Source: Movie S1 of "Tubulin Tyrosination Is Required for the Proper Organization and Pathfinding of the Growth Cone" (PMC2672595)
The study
The authors compare precerebellar neurons of wild-type mouse embryos with those of embryos lacking tubulin tyrosine ligase (TTL), the enzyme that puts the last tyrosine back on alpha-tubulin. They examine axon growth, growth cones and the cytoskeleton in the animal, in hindbrain cultures and in collagen gels.

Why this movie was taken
It is the wild-type half of a pair (Movie S2 is the TTL knock-out). E12.5 rhombic lips were electroporated with GFP, and explants were cultured in a collagen matrix facing cells that secrete the attractant Netrin-1. GFP (shown in grey) fills single neurons; it marks cell shape, not a particular protein. Single panel, widefield time-lapse, 20x or 40x objective, started after 2 days in culture, one image every 5 or 10 min. The printed clock runs from 00:00 to 09:50, most likely hours:minutes. No scale bar. The file's own caption is empty; identity and genotype come from file order and text. The direction of the Netrin-1 source is not marked.

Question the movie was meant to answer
How do the distal tip and growth cone of a wild-type axon behave over time in the collagen matrix, in shape and in path?

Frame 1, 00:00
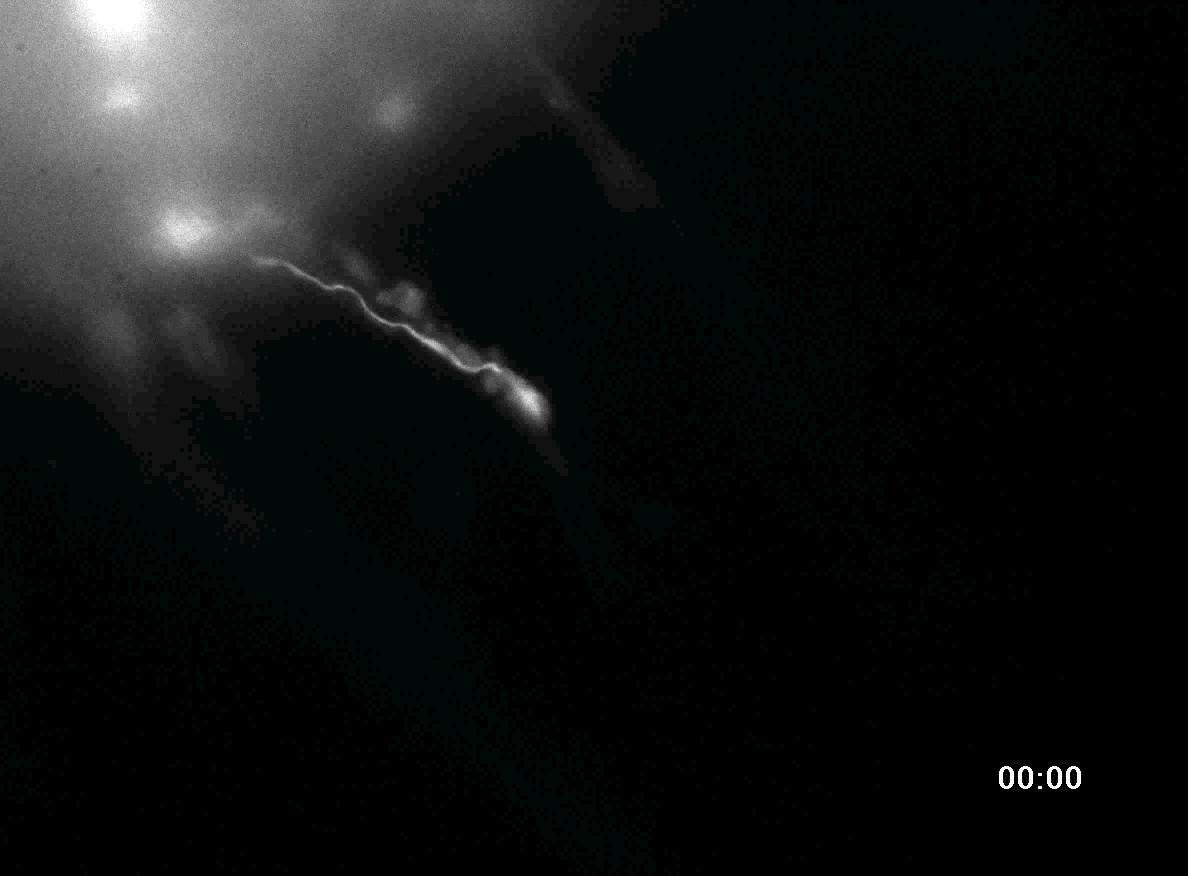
Precerebellar neurons born in the rhombic lip are growing out of the explant into collagen, each steered by the growth cone at its axon's tip. In such cones, actin-driven protrusions probe the surroundings while microtubules push in from the shaft to consolidate an advance. Netrin-1, acting through receptors such as DCC, attracts these axons. TTL keeps microtubules rich in tyrosinated tubulin, which in other work recruits plus-end proteins such as CLIP-170 and favours depolymerization by certain kinesins. This wild-type neuron therefore sets the normal pattern of tip shape and path against which TTL loss can be judged; GFP reports only the cell's outline.

After two days in culture, one axon has already left the explant, whose crowded labelled cells merge into a bright haze. Its thin, unbranched shaft undulates gently, perhaps because it bends around collagen fibres or carries slack, and runs to a bright, elongated swelling with a faint extension ahead. The swelling is probably the growth cone, although a migrating cell body with a leading process is possible, since these neurons also migrate. The blurred spot near the shaft's origin may be its soma, but the connection is unresolved. Dimmer, out-of-focus profiles beside the shaft suggest other processes or cells. One frame cannot show whether the tip is advancing, pausing or retracting.

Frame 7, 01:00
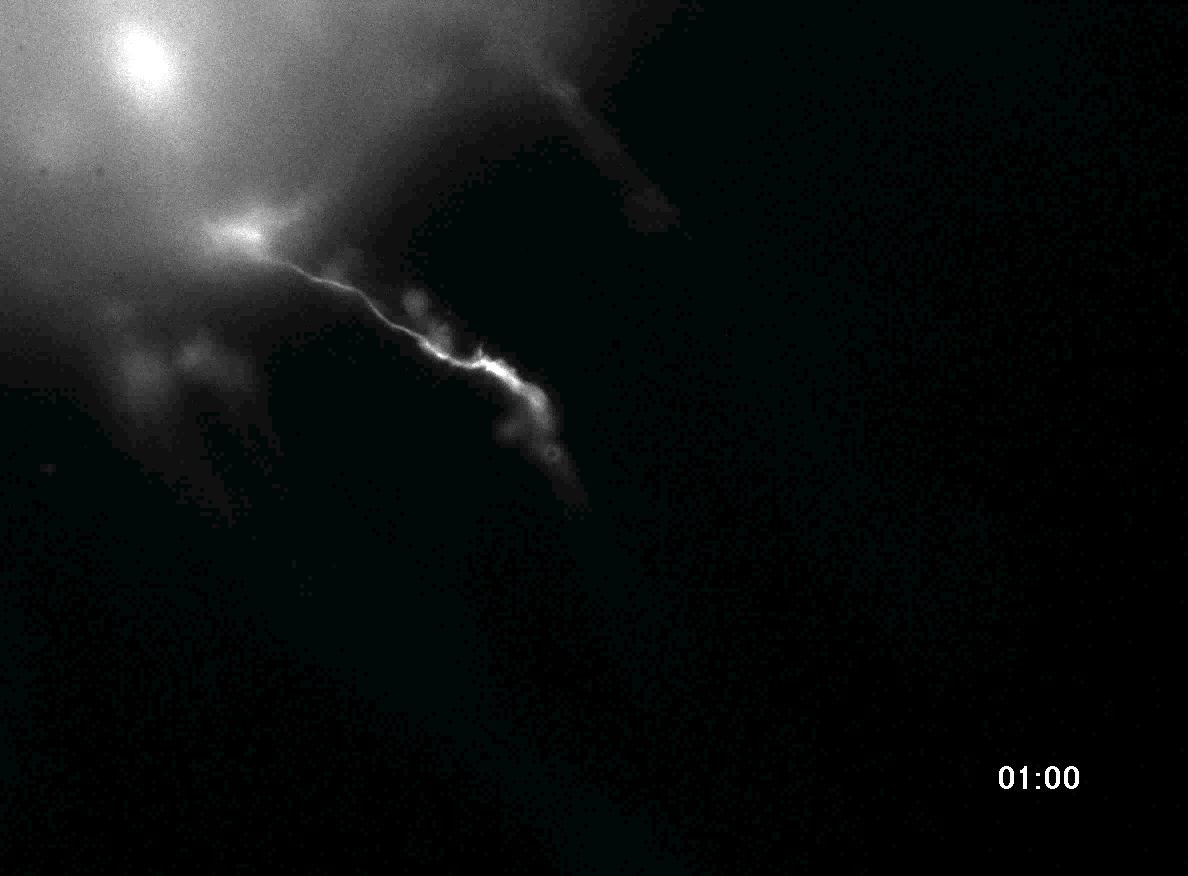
The axon tip advances in the first part of the hour, then pauses and reorganises. Until about 00:39, the terminal swelling stretches into a long, curved tip that bends away from the shaft's original line. The shaft behind it holds its course, as expected if growth occurs at the tip while the older axon stays anchored in the collagen. This favours a growth cone, though a migrating soma is not excluded. The curve could be steering toward Netrin-1 or deflection by matrix fibres; the source is unmarked.

The tip then gains little ground. By 01:00 the brightest GFP lies farther back, along a thickened segment bearing short spikes, while a dim extension still points ahead. Cytoplasm may have redistributed as the cone remodelled, with actin-rich filopodia forming behind it, or a second growth cone may be following the axon; a focus shift could also dim the tip. Between 00:49 and 01:00 the presumed soma jumps about one body length toward the axon's origin, like a saltatory translocation step. A faint process leads from it away from this axon, however, so it may belong to another neuron.

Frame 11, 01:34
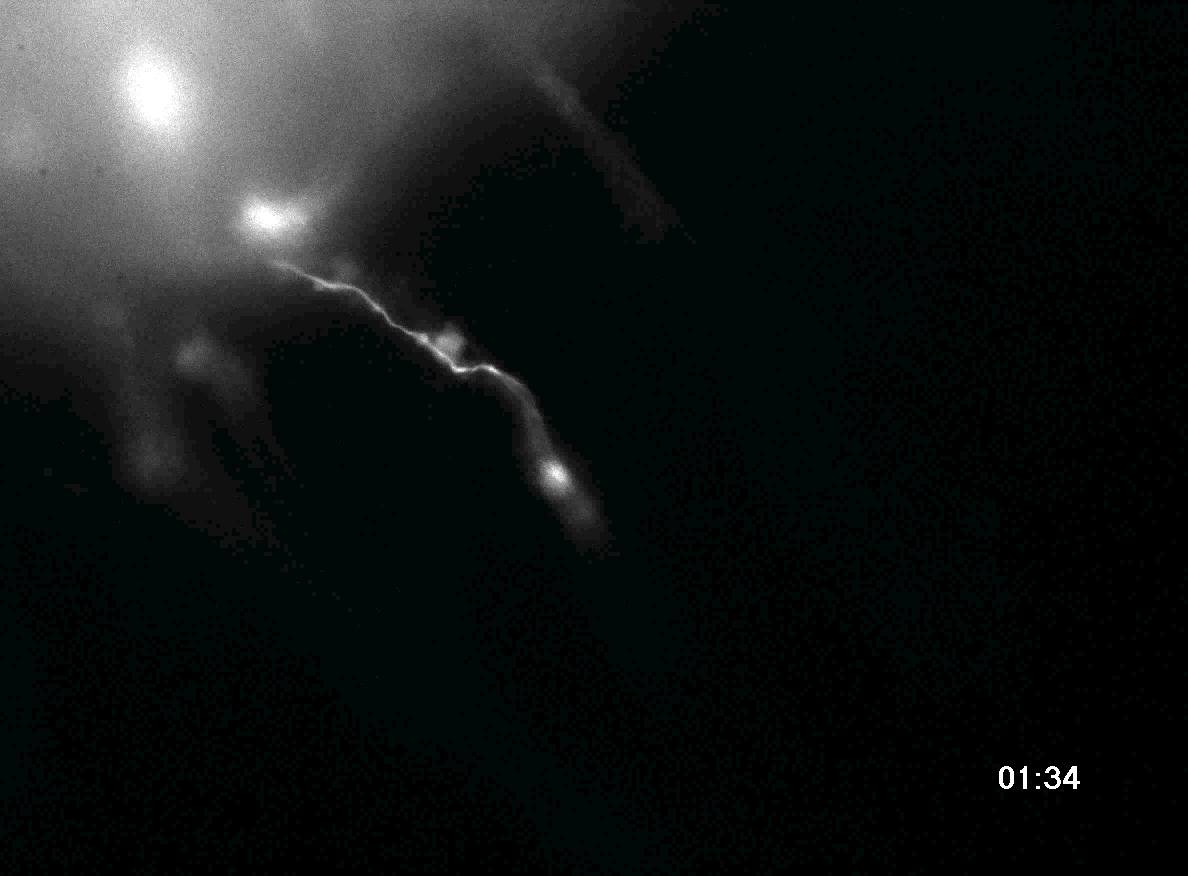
The leading edge of growth resumes as a compact, motile swelling that travels outward along the path already taken by the curved tip. The spiky segment first gathers into a small star-shaped body by 01:09, then moves quickly forward to 01:15 and more slowly afterwards, nearly closing on the dim tip ahead, which itself gains only a little. Behind it the thick segment narrows to a thin, kinked shaft, as expected when membrane protrusions withdraw and microtubules bundle.

This favours a second growth cone tracking an earlier axon over simple redistribution of cytoplasm in one cone; a growth-cone-like wave moving down a single axon, or a migrating soma, remains possible. A fainter body also creeps along the shaft, perhaps another follower using it as a track.

The presumed soma near the origin now shifts away from the shaft, toward the process that points away from this axon, which makes it more likely to be another cell.

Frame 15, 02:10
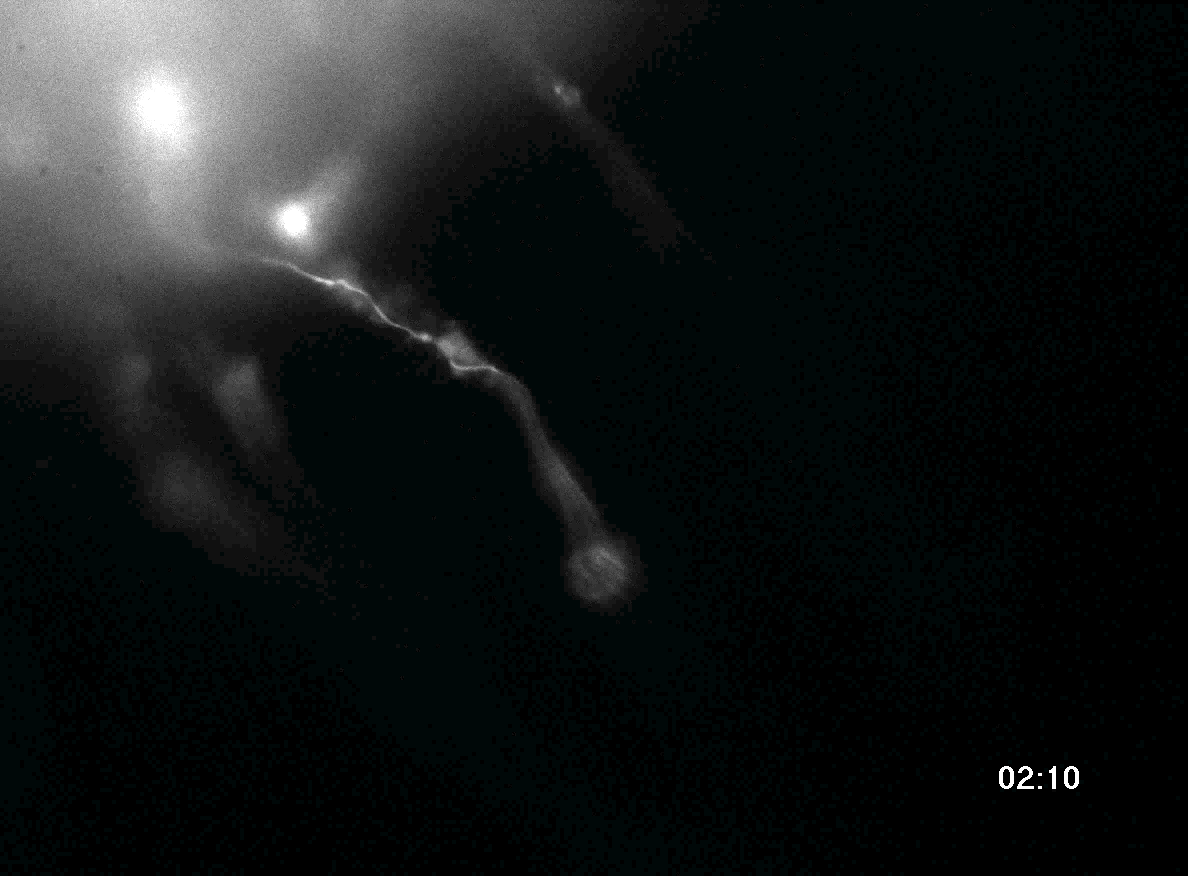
The compact swelling catches up with the dim tip, and the axon now appears to have a single rounded ending that has moved farther out. The swelling advances fairly steadily until about 02:05, then gains almost nothing by 02:10. This arrival weakens my preference for a second growth cone: a growth-cone-like wave carrying actin and membrane down one axon would also end by merging with its tip, as described in hippocampal neurons, where arriving waves usually extend the tip [PMC5372798]. Two overlapping cones remain possible.

The ending's broad disc probably exaggerates its size, because the distal axon blurs too while the proximal shaft stays sharp. The tip is therefore probably growing out of the focal plane through the three-dimensional matrix, so its dimming need not mean collapse or GFP loss.

The faint body on the shaft barely progresses but changes shape, as a paused follower might. A bright body deeper in the explant, almost still in this interval, now shows a blurred process curving down to the shaft's base, making it the better candidate for this axon's soma. My earlier candidate rounds up beside a process pointing away, so it is probably a different neuron. Near the explant, neighbouring blurred profiles also extend outward, so outgrowth is not confined to this axon.

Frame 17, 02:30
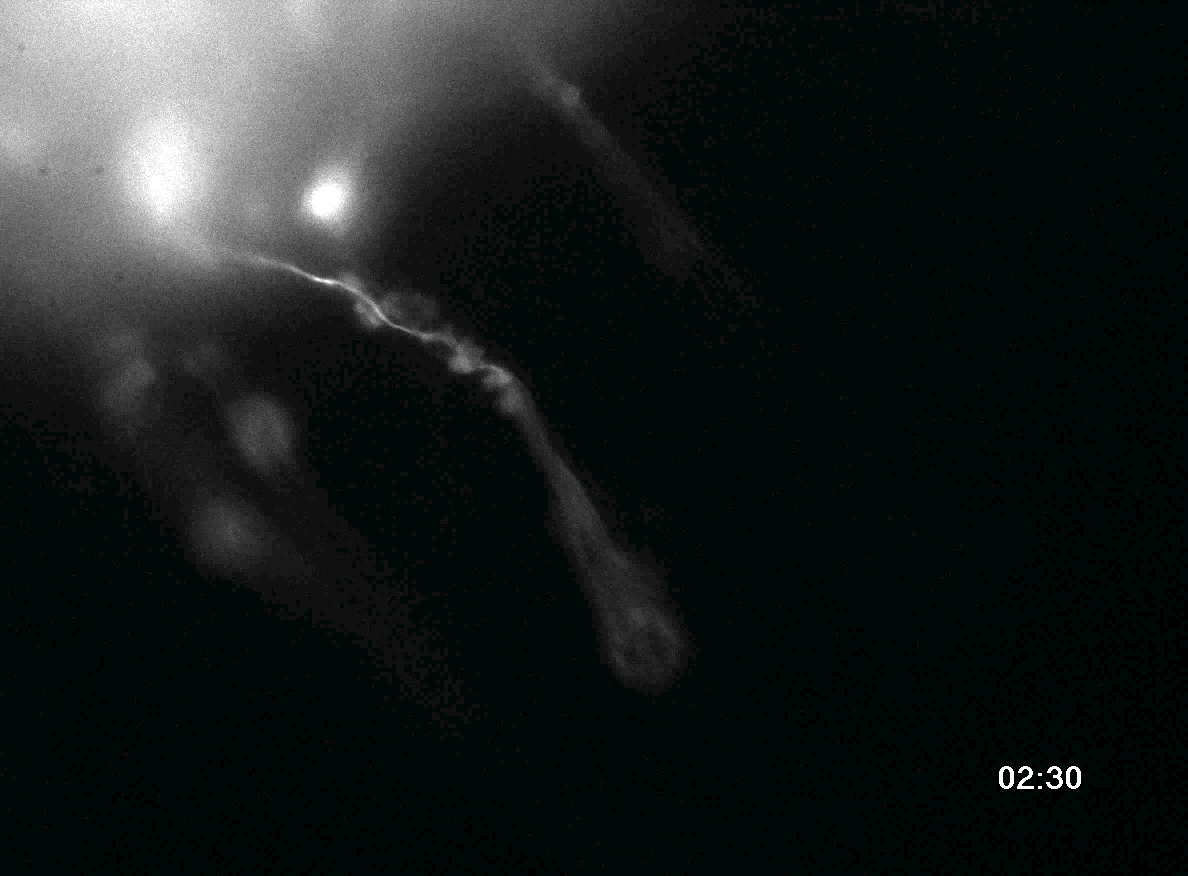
The axon resumes steady growth, its ending moving outward by similar amounts in each ten-minute step and without turning, so the pause at 02:10 was brief. The cone and distal axon blur further as the cone probably keeps leaving the focal plane. Its width is therefore unreliable.

The sharp proximal shaft loses some of its kinks, as expected if pull from the advancing cone takes up slack. Several rounded swellings now sit along it where I described one follower: the outermost creeps forward, while one nearer the explant stays put. They could be follower growth cones on a shared track or varicosities of defocused axons.

After its near standstill, the deeper soma candidate jumps toward the axon's origin and elongates into the blurred process that tapers into the shaft. It is probably this axon's soma making a saltatory step behind its leading process, and it does so while the tip also grows. Continuity through the blur is not fully resolved. My earlier soma candidate keeps moving away, strengthening its assignment to another neuron. Neighbouring processes also lengthen roughly parallel to this axon, consistent with a shared attractive or matrix cue.

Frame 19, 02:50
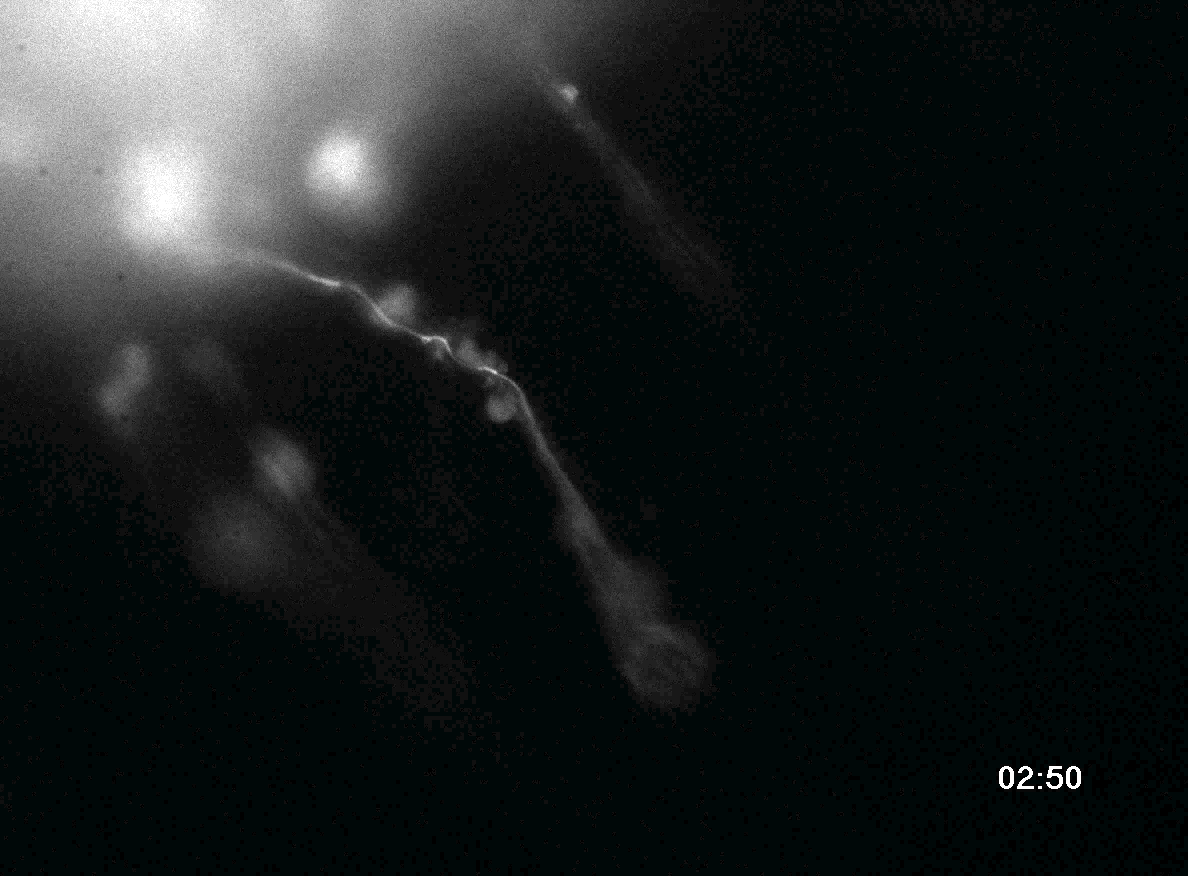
The axon keeps extending, but slowly: its tip gains a small, similar distance in each ten-minute step and leans slightly to one side. That lean is too small to call Netrin-1 steering. The ring-like texture of the ending is probably defocus, so filopodia there cannot be assessed.

Behind the tip, the axon past the main bend now resolves as a thin, smooth process farther out. It may be consolidating as microtubules bundle, although a focus change could also reveal it. The proximal shaft still bends sharply, weakening my suggestion that pull from the cone takes up its slack.

The rounded swellings change shape and prominence but do not travel steadily outward; the outermost now bulges from the side of the bend. They look more like varicosities or paused side structures than followers.

The bright body at the axon's origin moves closer and rounds up, still compatible with its soma translocating. A neighbouring cell body advances outward behind a faint process, probably a migrating neuron.

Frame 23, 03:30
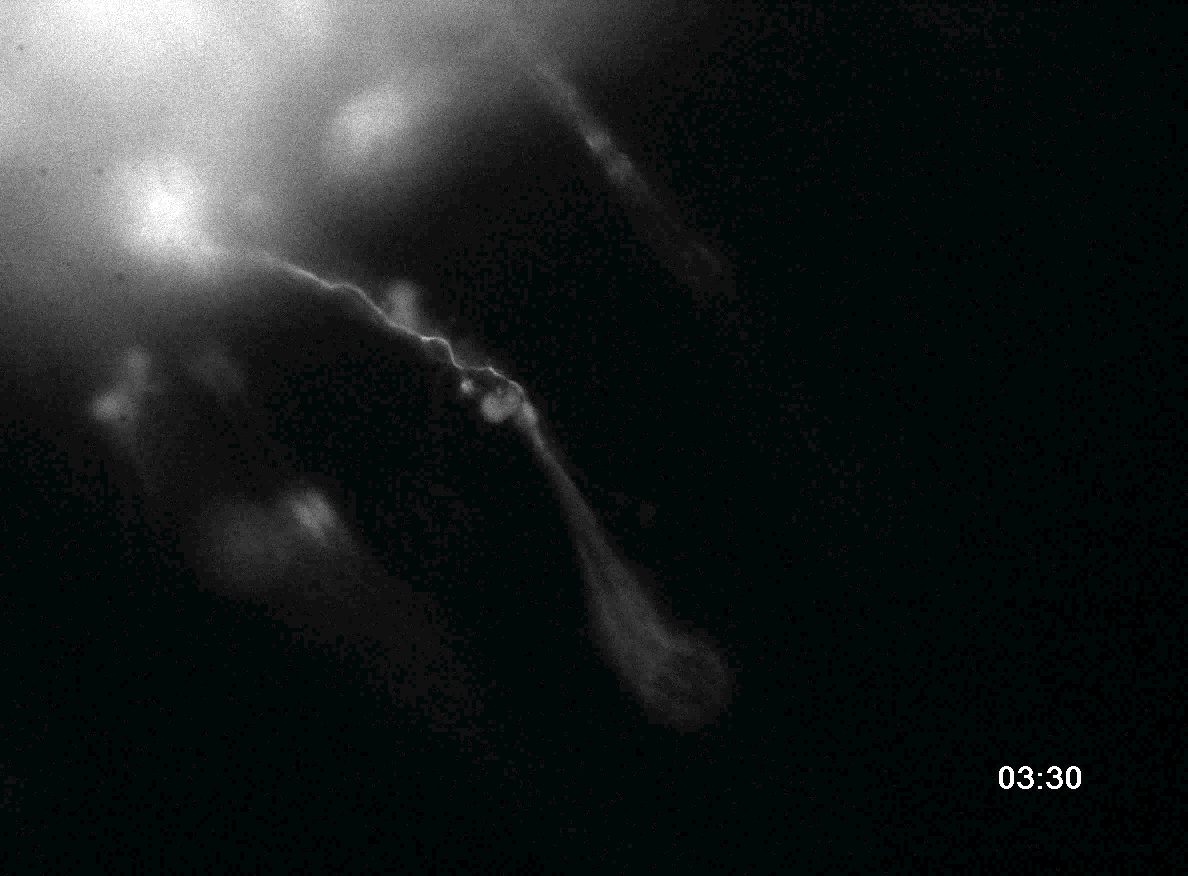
The axon tip slows further: the rounded ending gains a little ground until about 03:10 and then nearly stalls. A second soft swelling lies just behind it from 03:10 and blends into a broader ending by 03:30, perhaps more membrane or cytoplasm arriving, or a second cone.

The older shaft remains mechanically flexible. Its kinks near the bend ease at 03:00, then sharpen again, as expected if tension fluctuates between anchoring points instead of being steadily taken up by the cone.

At the bend, the two separate swellings give way to one lobed cluster by 03:10, while a small body changes shape alongside. By 03:30 bright signal extends past the bend, so something may be starting outward; this makes purely stationary varicosities less likely.

On the neighbouring process, a bright swelling travels outward and becomes beaded while the faint far end stays put, consistent with a wave, transported material or follower. The axon's presumed soma barely moves, pausing any translocation. The lower neighbouring cell body continues outward.

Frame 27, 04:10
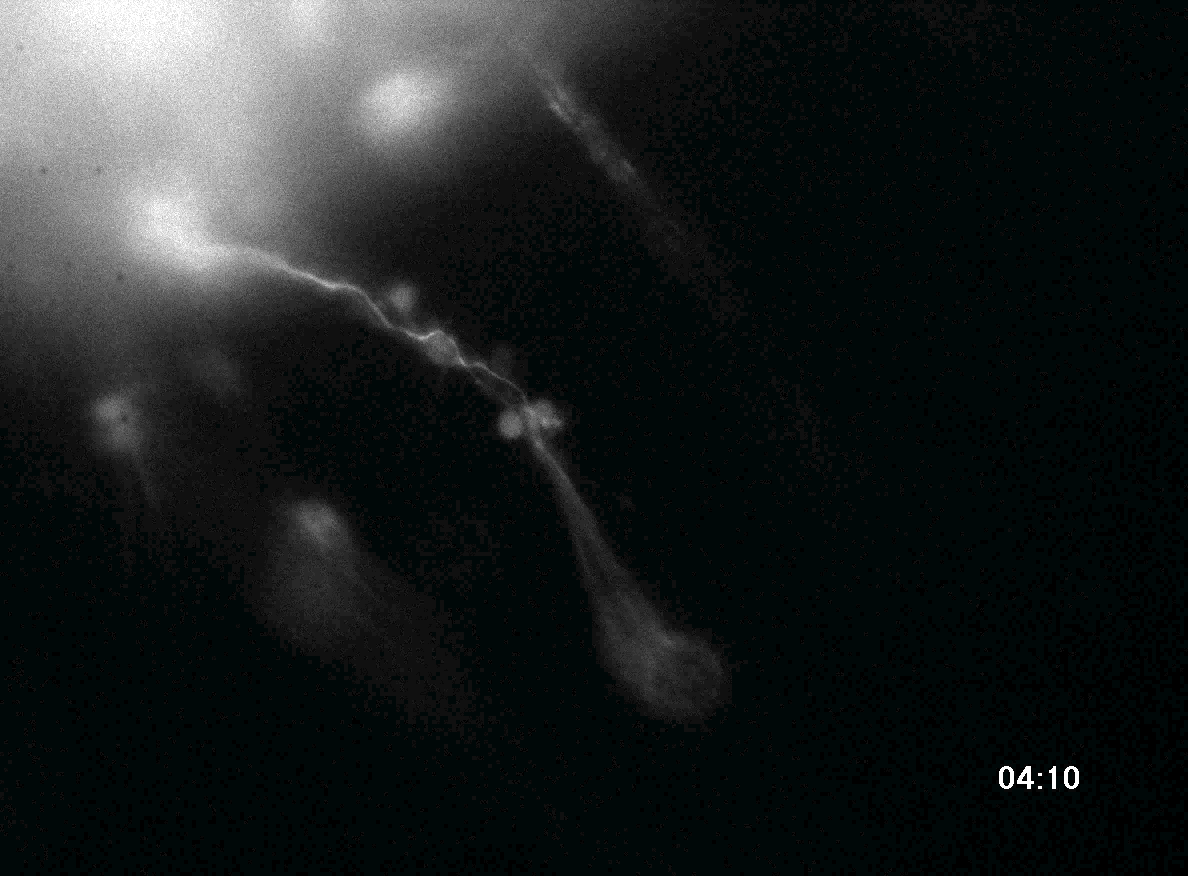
The axon tip now stalls: its rounded ending probes slightly forward by 03:40–03:50, then falls back by 04:00, with no net gain. Its protrusions are probably not being stabilised here, although defocus hides the cone's edge.

Activity shifts to the shaft. The lobed cluster divides into two rounded swellings flanking the bend, which creep outward slightly and then stop, so the start I suspected at 03:30 was not sustained. Nearer the explant, a new swelling emerges beside the side body and moves outward onto the shaft by 04:10, while the side body shrinks to a small ball. From 03:50, a second fine strand separates from the shaft just before the bend. Together these favour several axons sharing one track, with follower cones, over varicosities on one axon; a branch remains possible.

The shaft's kinks ease again. The presumed soma elongates into the axon's base, perhaps resuming translocation. Below, one neighbouring cell draws its two lobes into a rounded body behind a thin process, while a blurred profile slides outward, as migrating neurons might.

